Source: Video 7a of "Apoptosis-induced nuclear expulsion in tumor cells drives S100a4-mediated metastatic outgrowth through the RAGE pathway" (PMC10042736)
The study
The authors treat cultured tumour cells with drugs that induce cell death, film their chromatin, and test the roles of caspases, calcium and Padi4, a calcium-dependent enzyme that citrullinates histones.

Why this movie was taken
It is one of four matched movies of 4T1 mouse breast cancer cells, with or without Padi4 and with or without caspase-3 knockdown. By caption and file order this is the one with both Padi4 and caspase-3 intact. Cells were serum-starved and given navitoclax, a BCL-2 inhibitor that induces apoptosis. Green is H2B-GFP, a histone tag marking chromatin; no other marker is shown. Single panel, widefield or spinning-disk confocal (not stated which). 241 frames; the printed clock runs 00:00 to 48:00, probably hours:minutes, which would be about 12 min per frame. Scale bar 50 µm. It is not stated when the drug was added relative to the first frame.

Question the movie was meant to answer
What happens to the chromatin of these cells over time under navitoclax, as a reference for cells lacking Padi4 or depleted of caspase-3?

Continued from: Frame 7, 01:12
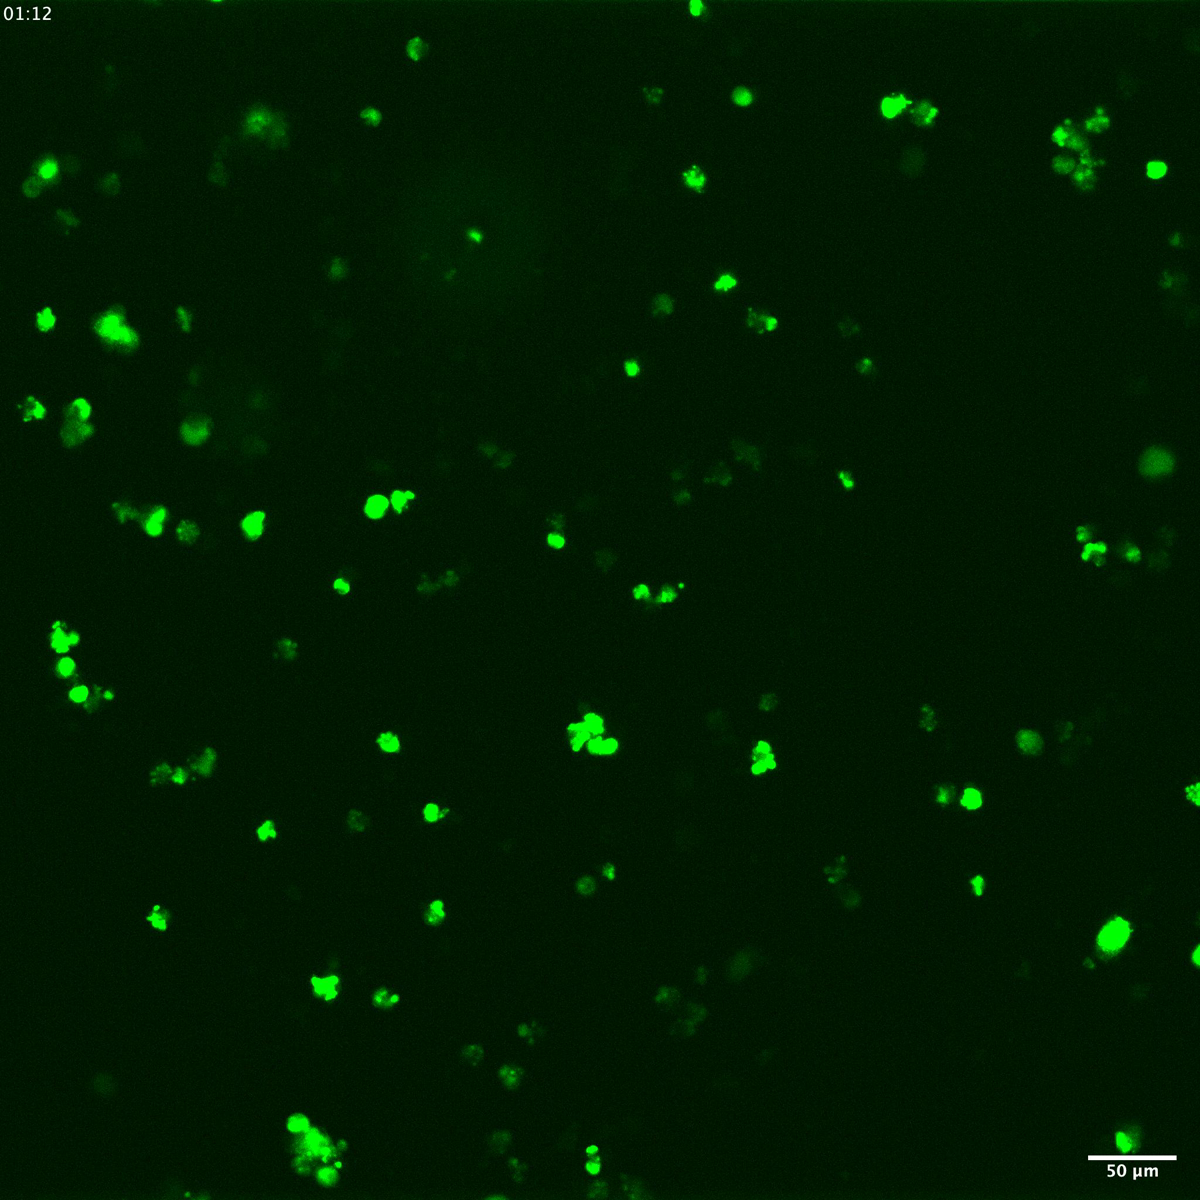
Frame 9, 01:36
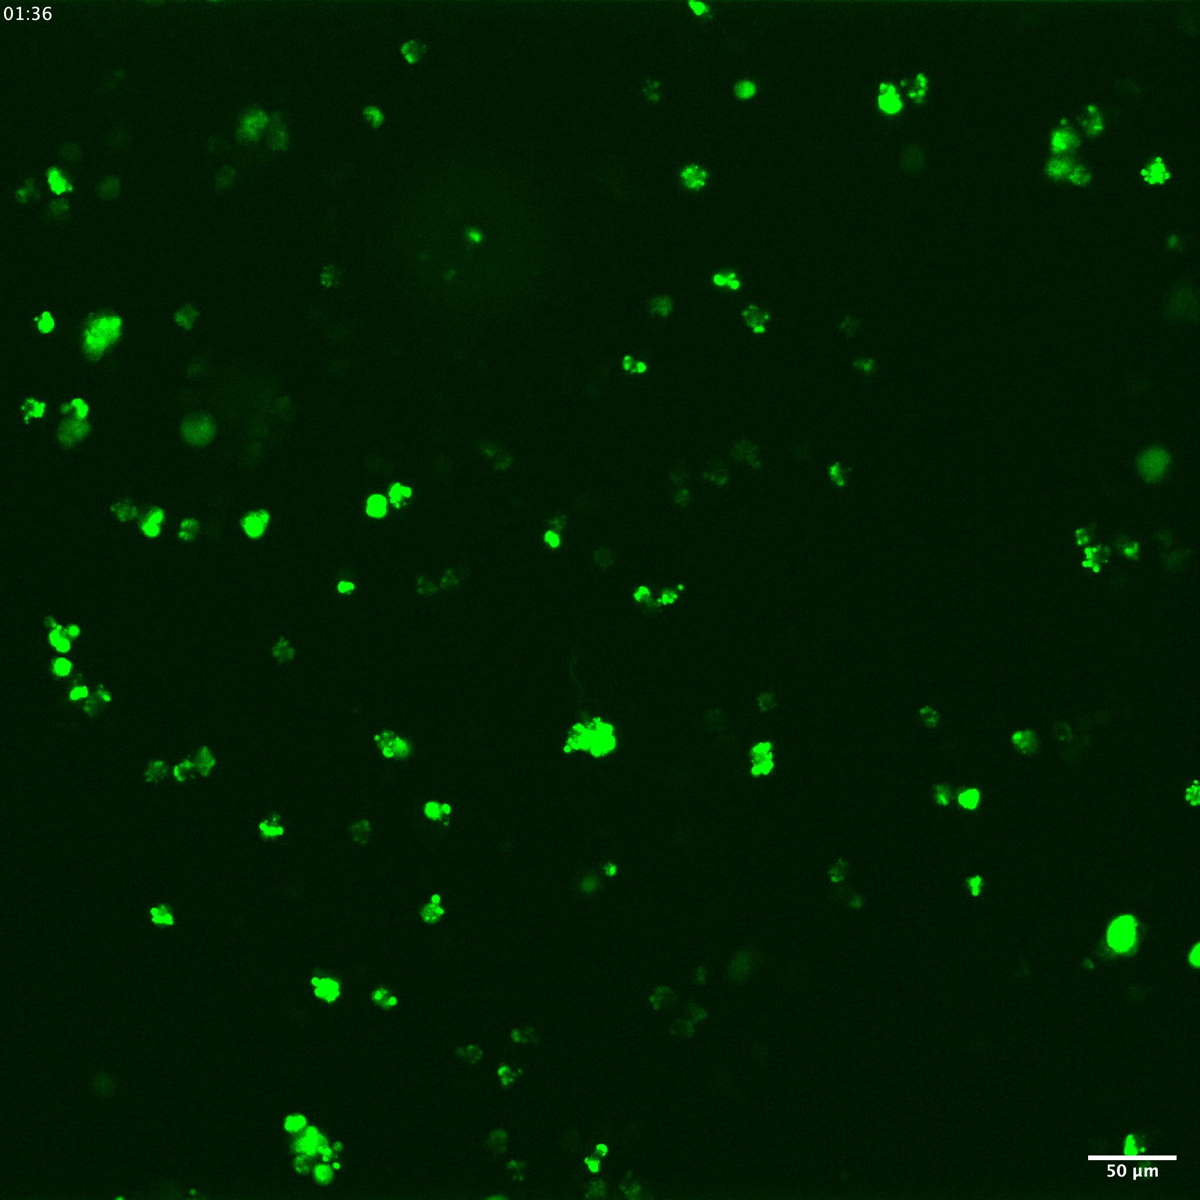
Apoptotic nuclei are breaking into smaller pieces, while a few dying cells seem to loosen their chromatin instead. One smooth, compact nucleus turns knobbly by 01:24 and is a rosette of beads by 01:36. Another becomes notched, then separates into rounded lumps. This stepwise course fits lamina weakening followed by contraction and blebbing, with caspase-3 probably driving both.

The dispersed, cell-sized body stays smooth and round, about 20 µm wide, and its brighter side evens out. Its persistence beside sharp neighbours makes swelling more likely than brief defocus, though H2B cannot separate citrullination from osmotic swelling. In a cell cluster, granular bodies also become smoother beside a still-beaded one; loss of focus could contribute.

The central clump grows more beaded, and a faint thread roughly 30 µm long appears next to it. It could be a chromatin strand drawn out of a dying cell, but one frame cannot exclude a labelled fibre drifting in. The first halo and remnant persist, with no new clear burst.

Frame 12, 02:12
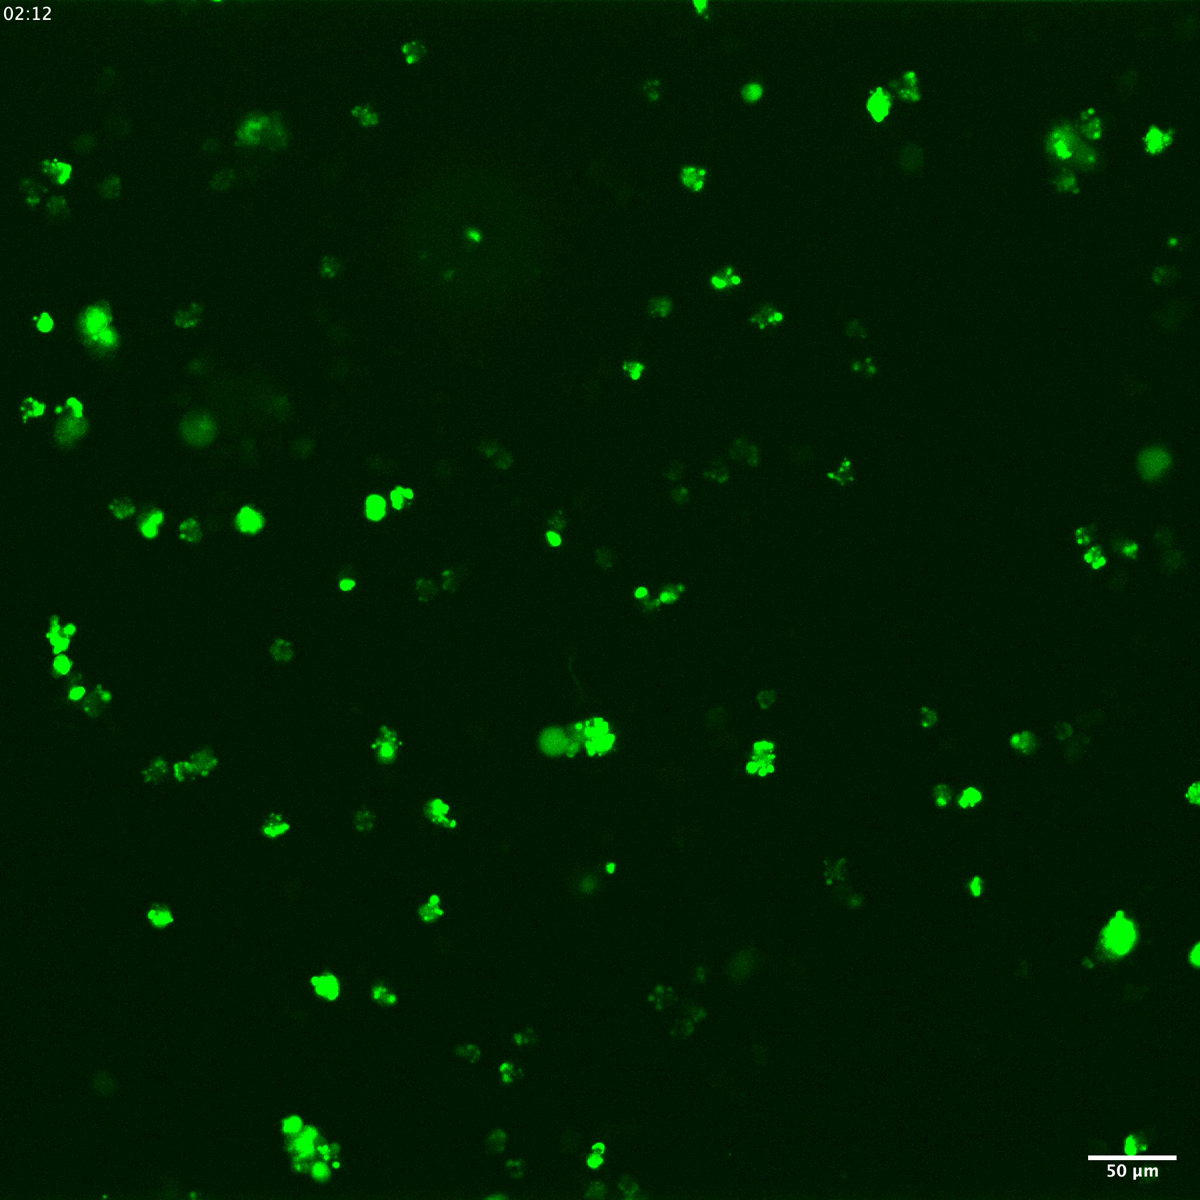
A second dying cell turns beaded chromatin into a smooth, evenly filled ball. At the edge of the central clump, a dim lobe appears by 02:00 and is a smooth H2B sphere about 18 µm wide by 02:12, bulging out beside beads that stay sharp. Defocus is therefore unlikely, although a rounded cell rolling out from the clump is possible. In a companion movie of 4T1 cells under navitoclax that also shows the cell bodies, similar H2B balls bulge out beside blebbed, shrunken, granular cells. This is therefore probably the onset of nuclear expulsion rather than swelling of a whole cell, and a thin membrane could still enclose the ball. Calcium entering a failing cell could activate Padi4 while water swells the chromatin, but H2B tests neither. The earlier dispersed body barely changes, so this state can last.

Apoptotic fragmentation continues: one compact nucleus becomes dim beads by 02:12, and another separates into specks from 01:48. One beaded nucleus instead looks more compact, through regrouping or rotation.

The faint thread persists beside the clump, making an anchored chromatin strand more plausible than drifting debris. The first halo also remains.

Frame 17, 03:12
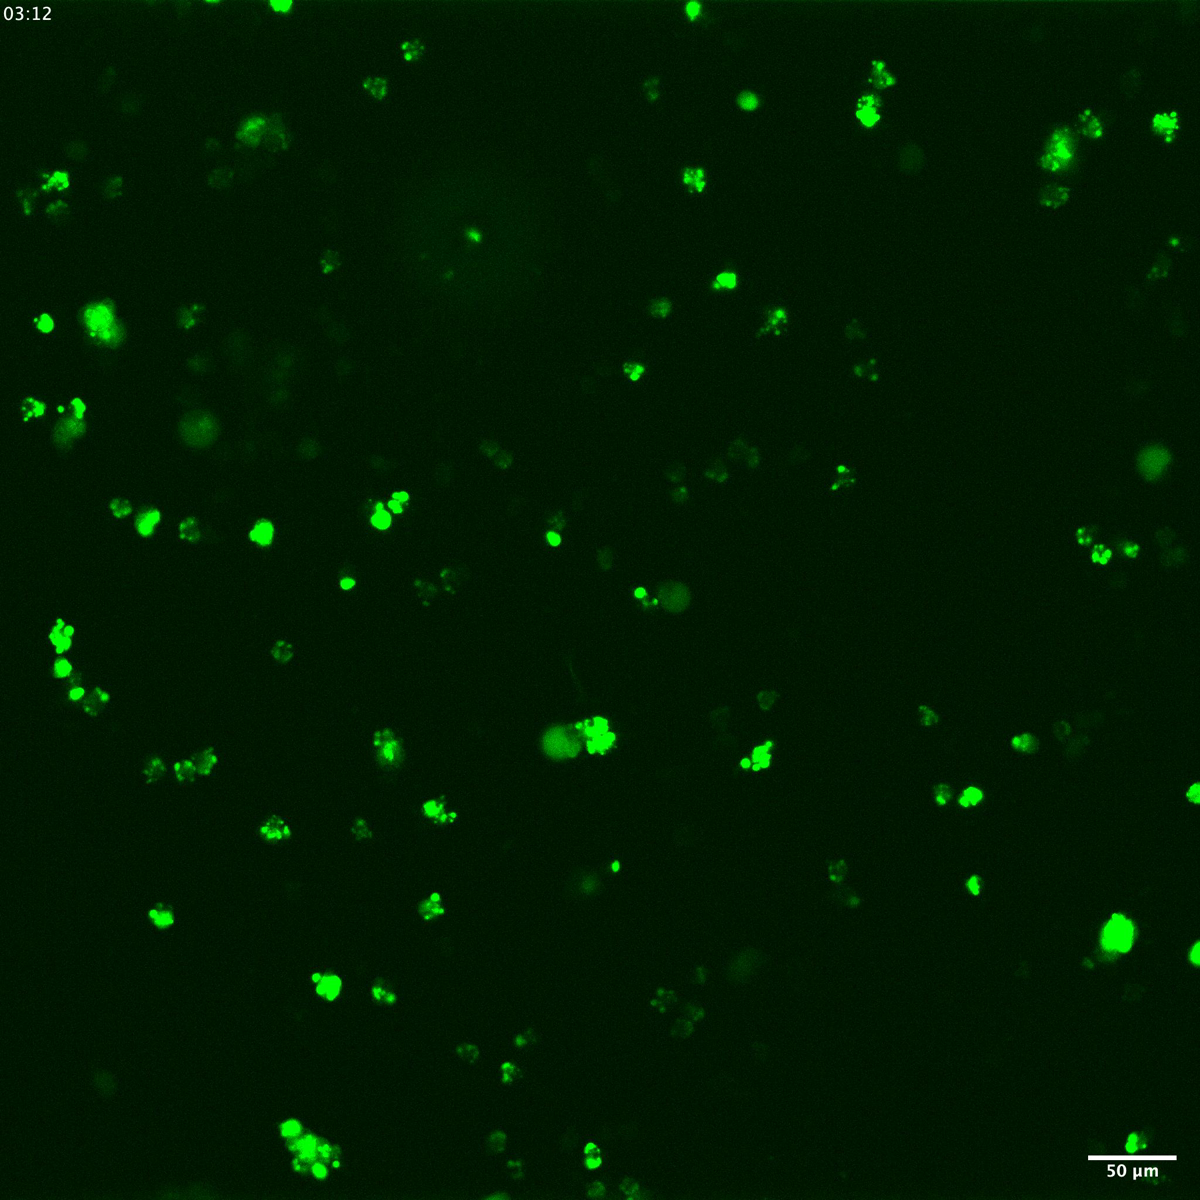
A third dying cell loosens its chromatin, this time clearly after it had fragmented. In the small group above the central clump, bright beads are still present at 02:24; by 02:36 a dim, even H2B ball replaces most of them, and it is a smooth sphere about 18–20 µm wide through 03:12. The adjoining bead stays sharp, so defocus is unlikely. Dispersal takes roughly one 12-minute step, suggesting a switch-like failure, perhaps calcium and water entering. The ball is several times wider than the beads it came from and sits beside the remaining one, as expected if chromatin is pushed out of the cell body, although H2B does not show the cell's border. Padi4 could loosen it, but H2B cannot separate this from osmotic swelling.

The sphere beside the central clump widens only slightly, from roughly 18 to 20 µm, and keeps a sharp rim. Neither sphere bursts or spreads into a halo.

Apoptotic fragmentation continues: one smooth nucleus of a touching pair shrinks by 02:48, then shows lumps and specks, and another becomes a dense mass capped by beads. The original halo persists.

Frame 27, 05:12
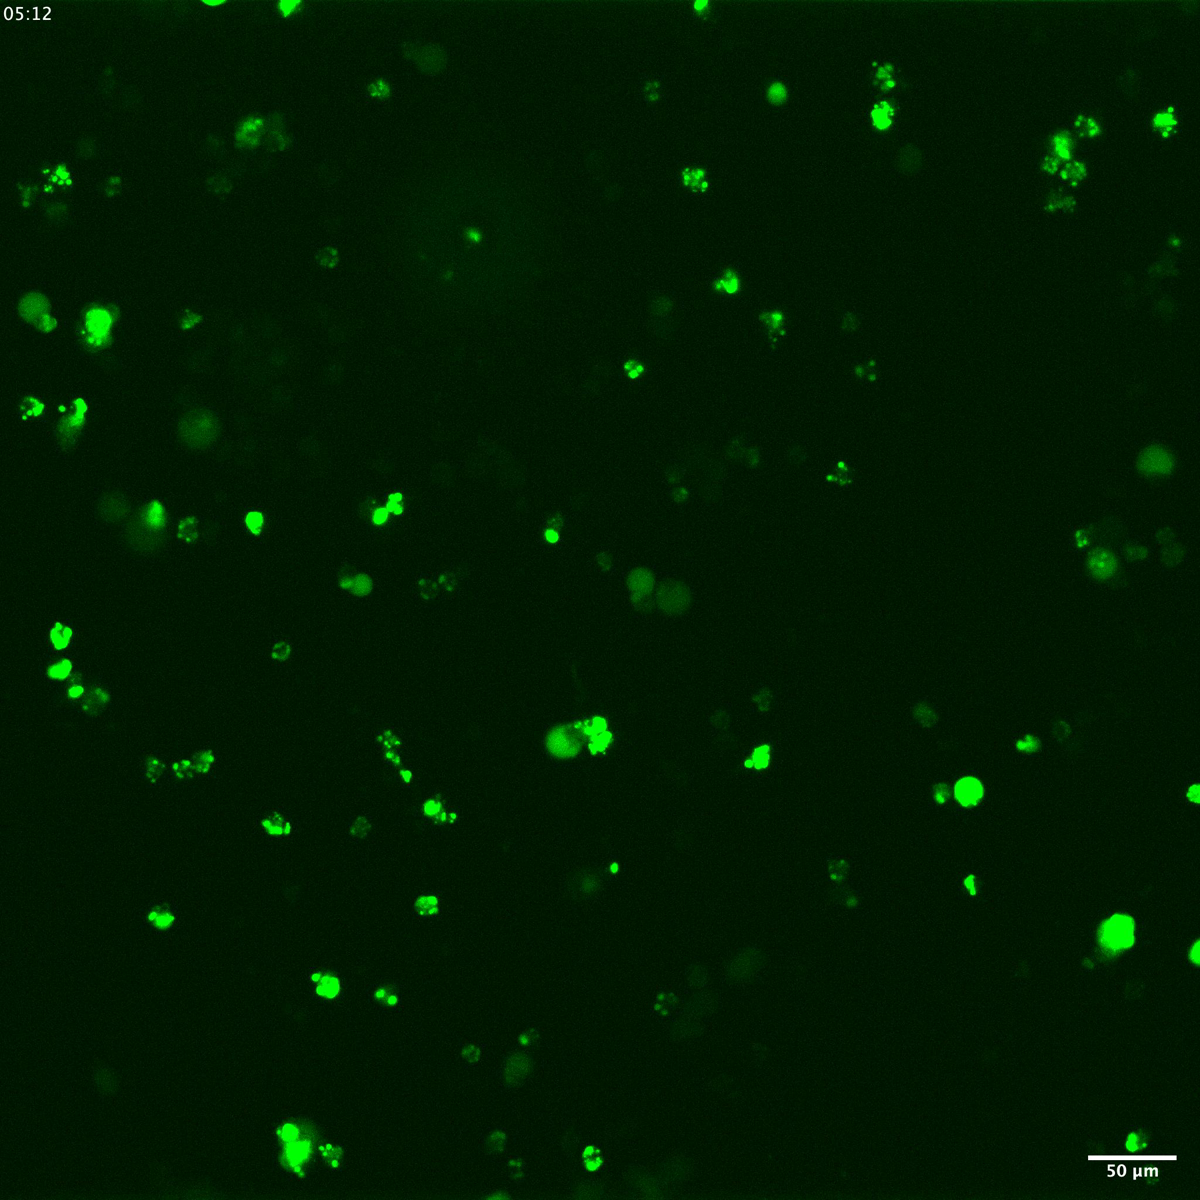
Late dying cells are now switching from compact fragments to swollen, evenly filled chromatin, making this a recurrent second stage rather than an oddity of three cells. One compact nucleus splits into lumps by 04:36 and is a dimmer, smooth H2B body with a side lobe by 05:12, so condensation, fragmentation and dispersal follow in order within an hour. Beads beside the earlier sphere above the central clump become spheres by 04:36; elsewhere, two lumpy or beaded nuclei turn into bodies about 16–17 µm wide between 04:48 and 05:12.

Dispersal is not always one-way. In a beaded cell left of the central clump, a dim ball bulges from the beads by 03:48, then shrinks and brightens until only a compact bead is left near 05:00. Its chromatin was perhaps pushed into a bleb that deflated, although settling into focus could contribute.

Sharp neighbours argue against general defocus. From other work, caspase-3 can cleave gasdermin E, which perforates the plasma membrane (PMC5216131, PMC8720079); incoming calcium could then activate Padi4. H2B cannot separate that from osmotic swelling.

One smooth nucleus instead shrinks from about 16 to 14 µm between 03:36 and 04:00, still condensing. The first halo remains.

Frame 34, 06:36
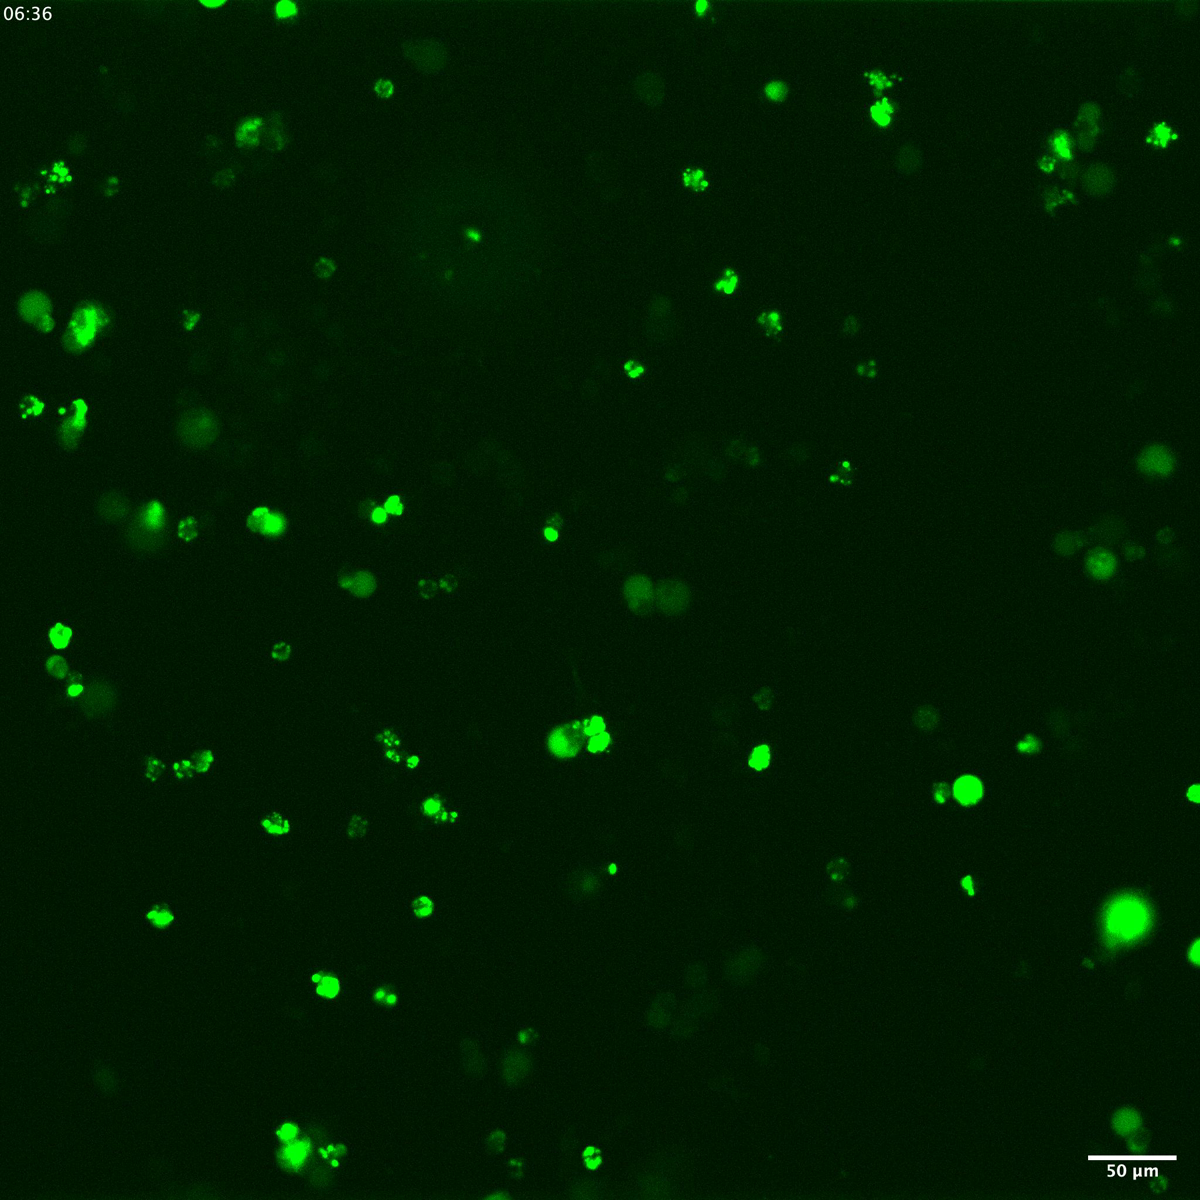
More apoptotic cells are switching from fragmented to swollen, dispersed chromatin, and this second stage now outpaces new fragmentation. The brightest lumpy mass, toward the right edge, keeps its lobes until 06:00 and is a rounded body nearly 30 µm wide by 06:12, then barely changes. Its blurred border could mean chromatin spreading beyond the former nucleus or the cell rising out of focus.

Other cells make the same switch at their own times: a beaded nucleus becomes a dim, smooth body between 06:00 and 06:12, and a compact one becomes two swollen lobes between 06:24 and 06:36. Such abrupt changes, after hours of stable fragments in some cells, suggest a threshold event, probably loss of membrane control that admits water and calcium. Padi4 could then loosen the chromatin, but H2B does not report citrullination.

One clumped nucleus still scatters into beads, so some fragmentation continues. The dispersed chromatin mostly stays as compact balls, which may already lie outside the cell bodies, and no second broad halo appears.

